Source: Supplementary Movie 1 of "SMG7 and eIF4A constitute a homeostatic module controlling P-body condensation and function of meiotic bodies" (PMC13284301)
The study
The authors examine P-bodies and stress granules, two kinds of RNA-protein granule, in Arabidopsis thaliana roots and in male meiotic cells (pollen mother cells, or meiocytes), using fluorescent reporter lines, mutants and heat shock.

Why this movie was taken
Most of the imaging in anthers used fixed tissue; this is a live recording of a reporter during meiosis. The plants express UBP1b-YFP from the native UBP1b promoter, in a line made by transforming the ubp1b-1 mutant. UBP1b is an RNA-binding protein used as a stress granule marker. Anthers contain the pollen mother cells, with the tapetum as the innermost cell layer of the anther locule around them; nothing is labelled in the frames. Single panel, greyscale, brighter meaning more YFP signal. Light sheet microscopy, 20x objective, one frame every 10 min, printed clock from 0 to 450 min. Scale bar 20 µm. No heat treatment is mentioned for this movie; the meiotic stage at the start is not stated.

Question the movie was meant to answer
How is UBP1b-YFP distributed in the cells of the anther during meiosis, and does that distribution change over time?

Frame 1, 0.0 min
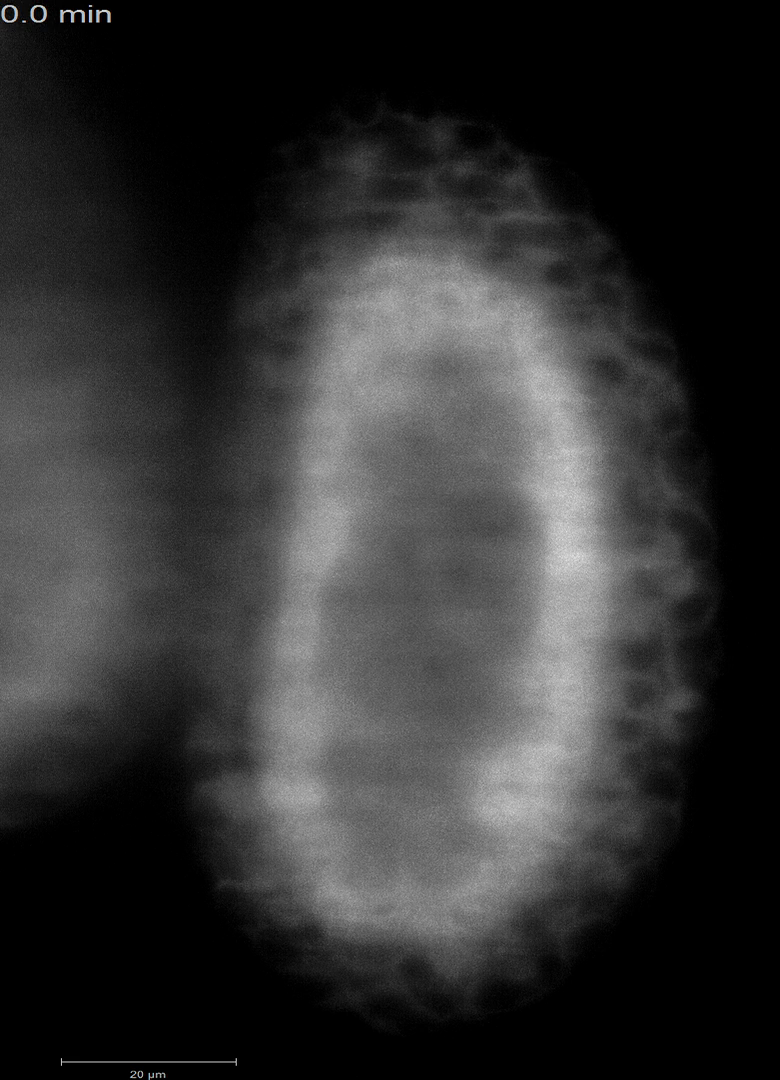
An Arabidopsis anther locule is a nursery in which pollen mother cells undergo meiosis inside the tapetum, a secretory layer that feeds them and later supplies pollen wall material. UBP1b is an RNA-binding protein that gathers with mRNAs into cytoplasmic stress granules during heat. In unstressed petiole cells of seedlings overexpressing a tagged UBP1b, the signal lies mainly in nuclei (PMC4911357). With native-promoter UBP1b-YFP and no reported heat, the recording asks whether meiosis alone changes where the protein sits.

At the start, UBP1b-YFP is most abundant in a continuous sleeve of cells around the locule, which by position is the tapetum. This fits a cytoplasm-rich, metabolically active tissue handling a lot of mRNA, though denser cytoplasm alone could account for part of the difference. The meiocytes inside carry about half as much signal, spread evenly, with no distinct granules, no bright nuclei and only vague darker patches that could be nuclei or boundaries between cells. The outer wall cells hold little reporter, confined to thin strands around dark spaces, probably cytoplasm pressed against large vacuoles.

UBP1b therefore appears dispersed in both tissues, but blur deep in the anther could hide small granules. The meiotic stage cannot be read, since neither chromosomes nor clear nuclear outlines are visible.

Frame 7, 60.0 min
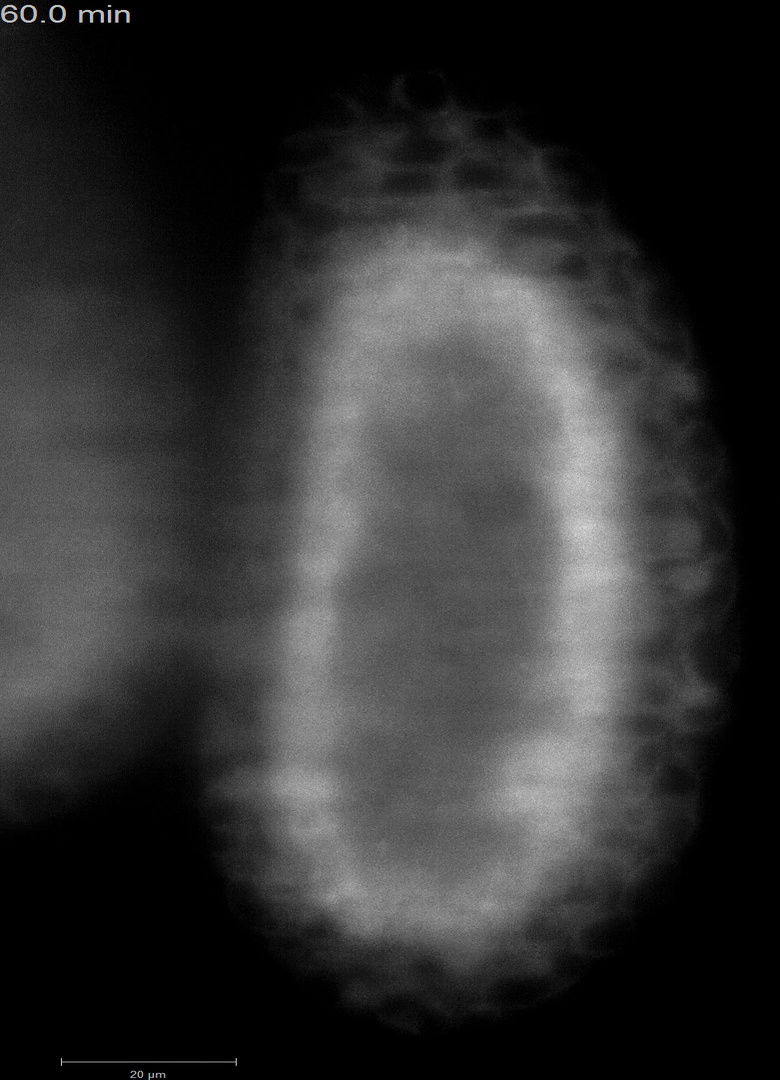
UBP1b stays mostly dispersed in tapetum and meiocytes through this first hour, but the first few specks emerge among the meiocytes toward its end. None stands out clearly from 0 to 40 min; two to four small, faint foci can be picked out at 50-60 min. They could be UBP1b beginning to condense with mRNA, or foci brought into view as the tissue shifts slightly through the light sheet. In seedlings an hour at 40 °C drives tagged UBP1b into many cytoplasmic granules (PMC4911357), and nothing on that scale happens here, so mounting and repeated illumination have probably not set off a strong stress response. The tapetal sleeve remains the richest in reporter.

The slightly different outline of the locule and the larger dark vacuoles in the wall cells at the anther tip most likely reflect the organ shifting through the light sheet rather than cells changing shape.

The otherwise steady distribution would suit a long stage such as prophase I, which live imaging shows lasting at least 20 h, whereas each later phase takes about one to four hours (PMC6559805). That is only a guess, because UBP1b does not mark chromosomes or spindles.

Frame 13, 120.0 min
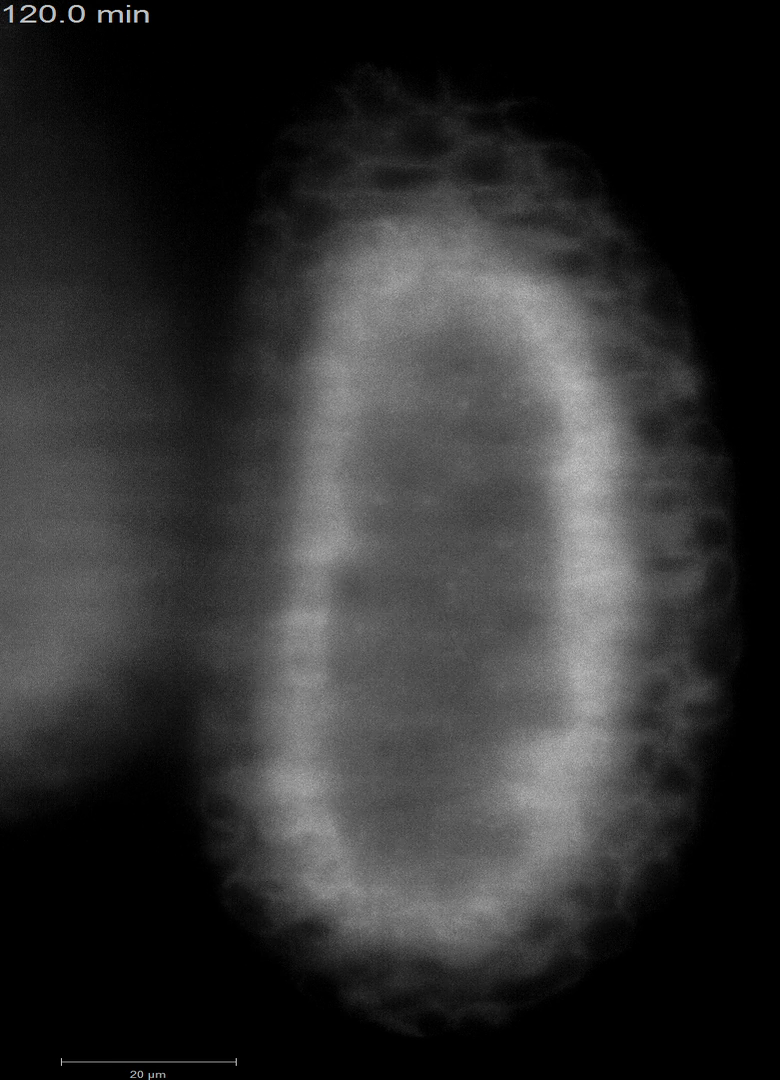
Meiocytes build up a small population of UBP1b foci within their otherwise dispersed pool. About two are detectable at 60-70 min and four to seven in each frame from 80 to 120 min, scattered among cells along the locule. They are faint, only about 10-15% brighter than the cytoplasm around them.

Some foci hold their place. One in the tip-ward third of the locule recurs within about 1 µm from 70 to 100 min and again at 120 min, while others are seen once or twice. The brief ones may dissolve, drift through the cytoplasm or leave the light sheet; ten-minute sampling cannot separate these. UBP1b probably condenses locally with mRNA here, as in a small stress granule, but without a second granule marker an autofluorescent organelle remains possible, and a slow change of plane could add to the rise. Most of the reporter stays diffuse, unlike the widespread granule formation known from heat-shocked tissue.

The tapetum remains richest in UBP1b and shows no clear foci, although its stronger diffuse signal could mask them. Meiotic progression still cannot be read.

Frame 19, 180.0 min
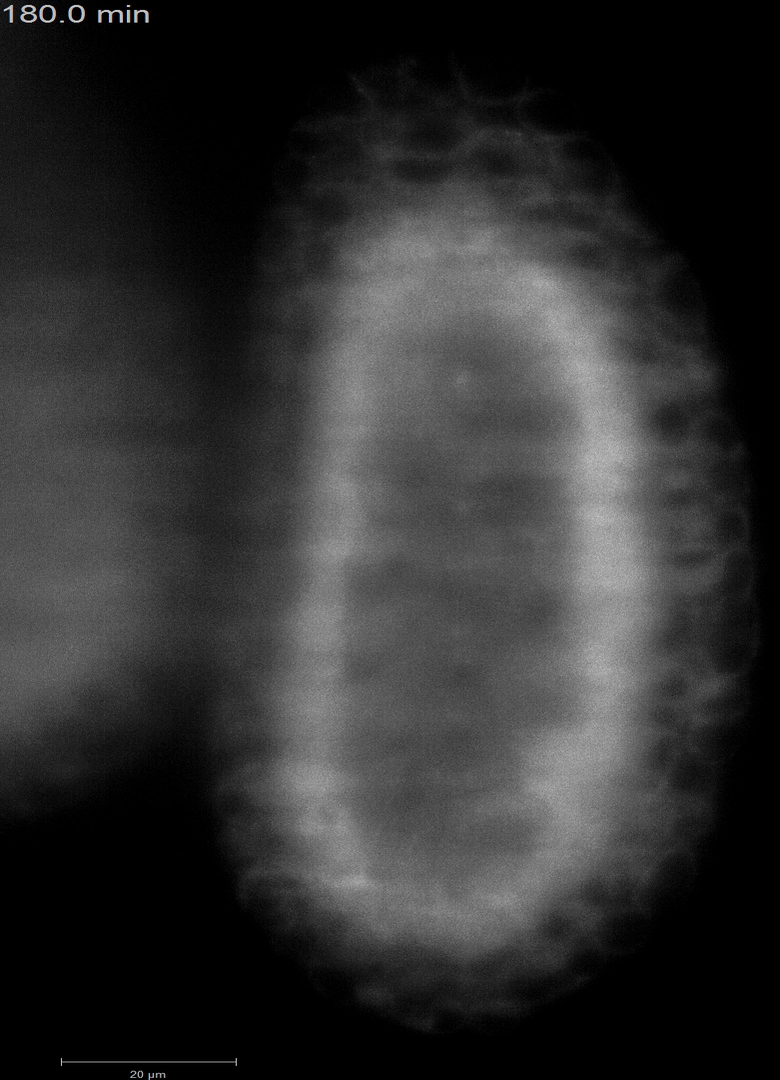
The meiocytes keep their sparse UBP1b foci, about four to ten per frame, and two can be followed well. Near the tip end of the locule, one among the meiocytes is visible at 150 min, is brightest at 160 min, and remains faintly in nearly the same place at 180 min. A second, about 14 µm farther toward the base, recurs at 120-140, 160, 170 and 180 min within a couple of micrometres of where a focus lay in the previous hour. Some foci therefore probably persist for tens of minutes or longer, although small movements through the light sheet could explain their rise and fall in brightness.

Such persistence would suit a condensate that keeps its identity while exchanging protein with the surrounding cytoplasm, as stress granules do in other systems, but exchange is not measured here. The foci do not grow into large bodies, so most UBP1b remains dispersed.

The meiocyte signal looks slightly patchier by 180 min, possibly from nuclei or cell boundaries, but no division is recognisable. The tapetum keeps its stronger, diffuse pool.

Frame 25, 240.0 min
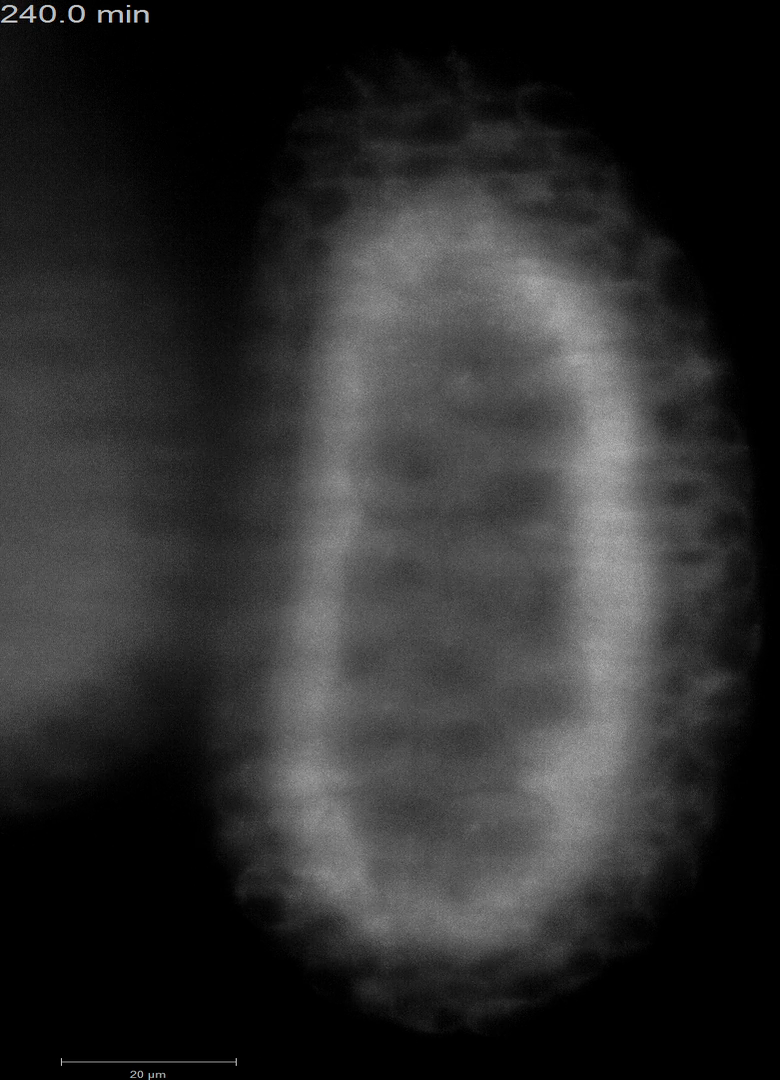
The meiocytes keep most of their UBP1b dispersed, and the focus near the tip end of the locule proves durable. It brightens again at 190 min, weakens by 210, returns at 220, is barely detectable at 230 and leaves a faint, less compact signal at 240 min, all in nearly the same place. Counting from 150 min, it probably lasts over an hour, so its earlier fading was not dissolution. Small movements through the light sheet could explain the flicker, as could growth and shrinkage of a condensate. Several other foci remain in most frames, and two in the middle of the locule recur close to earlier positions, but they do not gather into larger bodies.

The centres of the meiocytes slowly lose signal relative to their surroundings through this hour, and darker areas become better defined by 230-240 min, including a rounded one about 6 µm across. These are probably nuclei that hold less UBP1b than the cytoplasm, although a slight change of focal plane could reveal them without any meiotic change. A faint curved outline near the locule base from about 210 min may be a cell boundary. The tapetum remains richest in diffuse UBP1b, and no division is recognisable.

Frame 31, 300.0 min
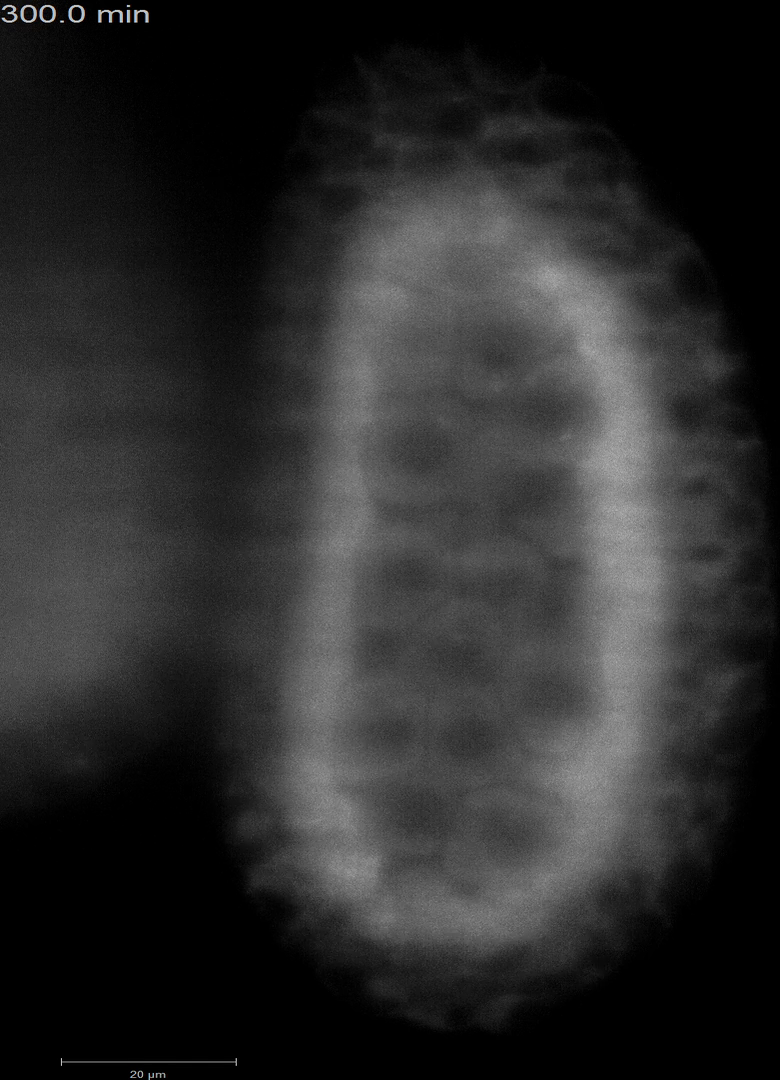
The meiocytes now resolve as individual cells, each with a UBP1b-poor centre inside reporter-rich cytoplasm. About a dozen rounded dark areas, roughly 5 µm across, deepen steadily through the hour until the centres are about 20% dimmer than their surroundings, and a curved rim of signal encloses one near the locule base at 300 min. Their size and roughly one-per-cell spacing strengthen the reading that they are nuclei holding little UBP1b. That would differ from unstressed petiole cells overexpressing the protein, where it is mainly nuclear (PMC4911357), so meiocytes may retain it in the cytoplasm. Meiocytes rounding up or advancing through prophase could make the centres more distinct, but so could movement into better focus. A spindle region could also exclude large RNA-protein complexes, so intact nuclear envelopes are not proven, and no division is recognisable.

UBP1b foci remain sparse. The long-lived one near the tip becomes diffuse and can no longer be followed confidently after about 260 min. A sharp speck stands out at 280 min about 7 µm away, toward the tapetum, and is fainter at 290 in the same place; whether it is the same condensate having moved cannot be told. The tapetum keeps its stronger, diffuse pool.

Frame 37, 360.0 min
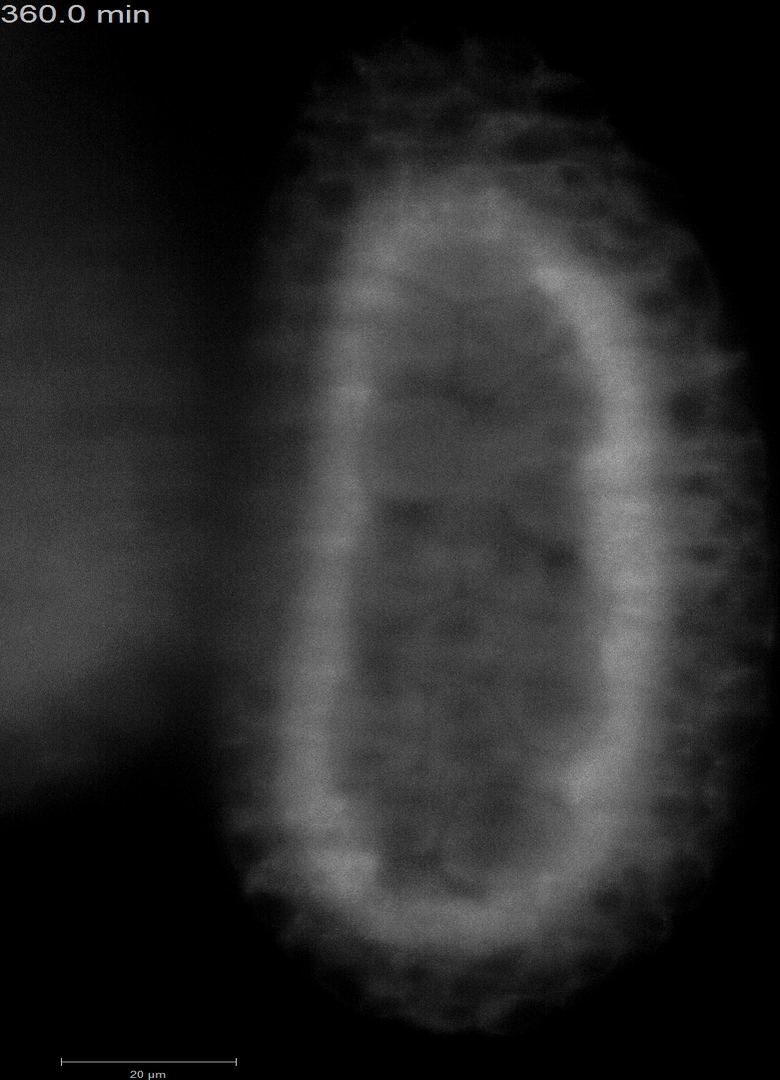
The meiocytes probably leave prophase I during this hour, as nuclear envelope breakdown lets cytoplasmic UBP1b into the former nuclear space. The UBP1b-poor centres are still present across most of the locule at 310 min. By 320 min they have filled in through the basal and middle region but linger in three cells near the tip, and by 330 min they are gone there too. This rapid, nearly synchronous change, with little alteration in tapetum or wall, argues against a focus shift and supports the reading that the earlier dark centres were nuclei. The order fits light-sheet imaging of chromosomes, in which meiocytes at the anther tip start segregation about 4 min after those at the base (PMC7012603).

From 320 to 340 min many interiors overshoot and become up to about 20% brighter than their surroundings, first in the base and middle and then near the tip. A spindle region that keeps organelles out could leave more room for diffuse UBP1b, which would suit metaphase I, but no spindle is marked. Darker gaps now separate some cells, probably callose-rich walls or extracellular space. By 350-360 min small, weak dark patches appear in the middle and lower locule; these could be reforming nuclei, but no chromosome separation or cell division is resolved.

No recognisable foci accompany the transition, so UBP1b redistributes mainly as a dispersed pool.

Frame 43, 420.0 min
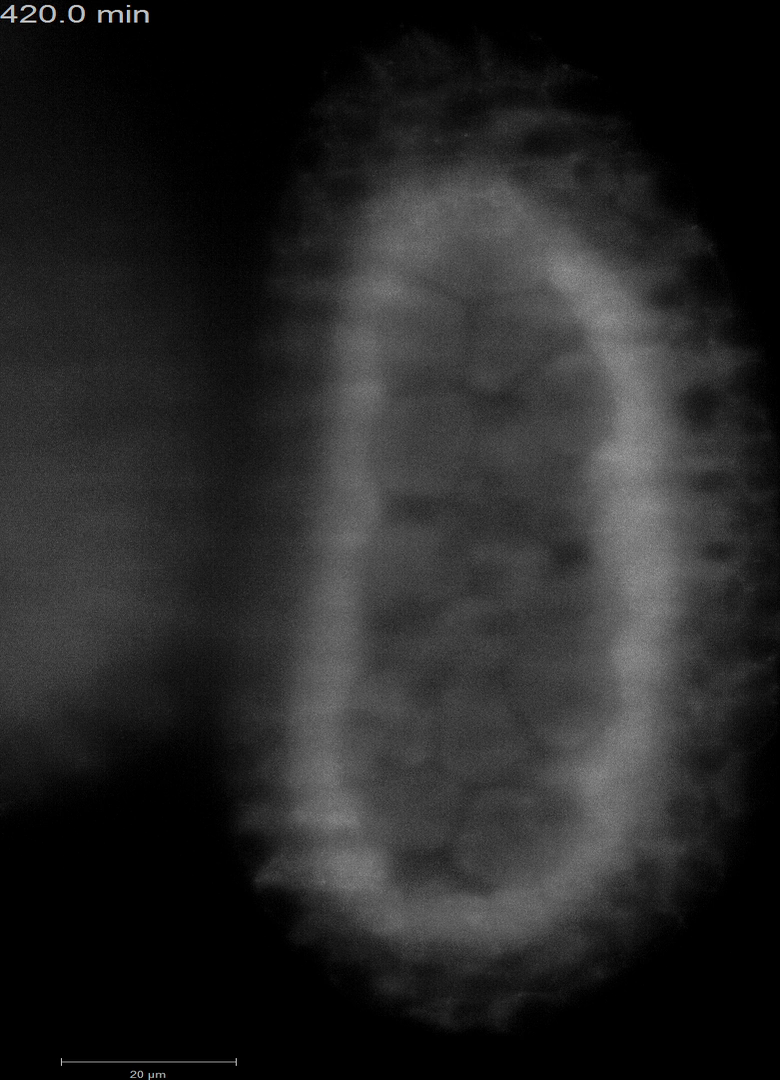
The meiocytes probably pass through the interval between the two meiotic divisions, as UBP1b-poor zones reappear inside them and then largely vanish. Several basal meiocytes have dark rounded centres at 370 min; one flattens at 380 min, and most have filled by 400-410. Cells nearer the tip follow later: one is dark and rounded at 380 min, becomes an oblique band by 400-410, and fills by 420. This base-before-tip order repeats that of the earlier filling, so it probably reflects slightly staggered meiotic progress rather than focus alone. The zones appear about 50 min after the first filling and last about 40-50 min, close to tubulin imaging in which meiosis I takes about 46 min and interkinesis 38 (PMC8509889).

The timing would suit nuclei reforming in interkinesis and opening again for meiosis II, but a single zone in most cells is odd when two nuclei are expected. The elongated ones, flanked by brighter domes, look more like the organelle band that gathers between sister nuclei, taking up space UBP1b would otherwise fill. That band normally lasts until the end of meiosis II (PMC9640475), so its loss by 420 min would put the cells further along. Without chromosome or organelle markers, neither is proven.

Thin dark lines at 420 min probably mark boundaries between meiocytes, not new division walls. UBP1b forms no recognisable foci, and the tapetal pool stays diffuse.

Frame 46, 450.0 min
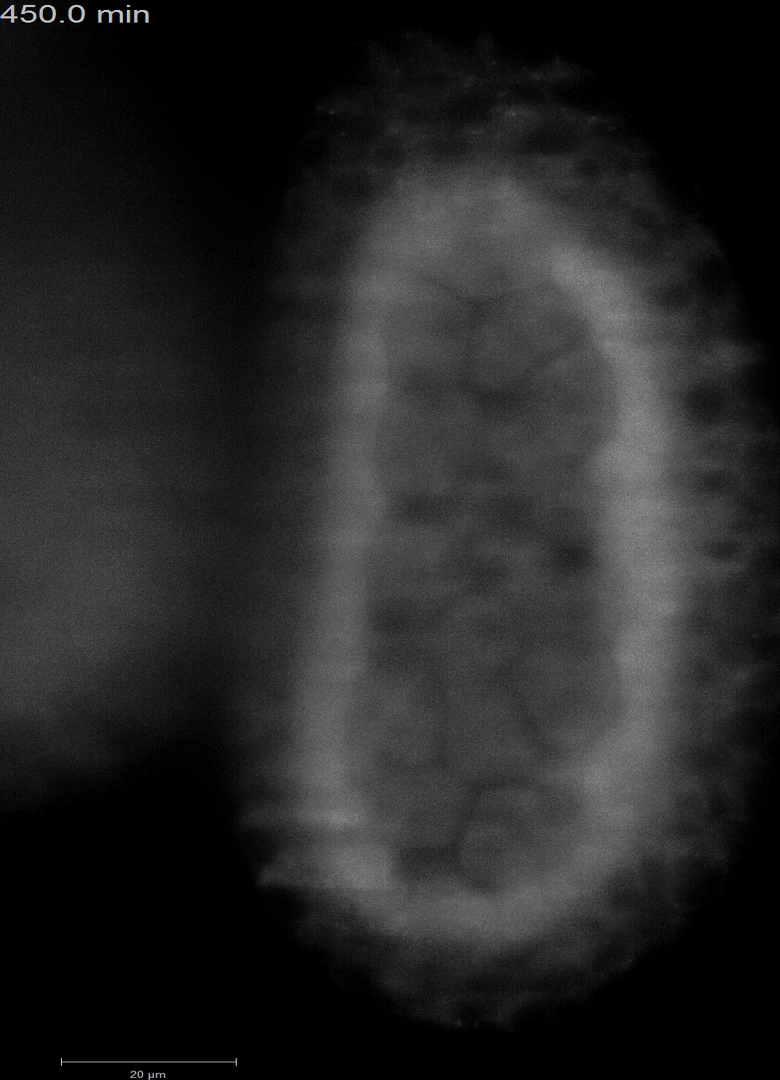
The meiocytes end the recording with UBP1b spread through nearly the whole cell interior and little further change. The UBP1b-poor zones that filled by 420 min do not clearly return, which would suit cells in the second division, with nuclear envelopes open, although the stage remains a guess. Weak dark patches in the middle of the locule look slightly deeper by 450 min, but they are irregular and could be reforming nuclei or spaces between cells.

The thin UBP1b-free lines around cells near the tip and base hold their places, supporting the reading that they are boundaries between meiocytes, probably callose-rich walls. No partitions divide individual cells. Arabidopsis meiocytes delay cytokinesis until both divisions are finished, and in tubulin imaging it follows the end of the meiosis II spindle by about 200 min (PMC8509889), so no tetrads are expected yet.

Across the movie, meiocyte UBP1b changes mainly by entering and leaving probable nuclear or organelle-excluded spaces. Small foci rose from almost none to several per frame during the first two hours and stayed sparse until about 300 min; none was recognisable during the presumed divisions. The tapetum kept the larger diffuse pool throughout.

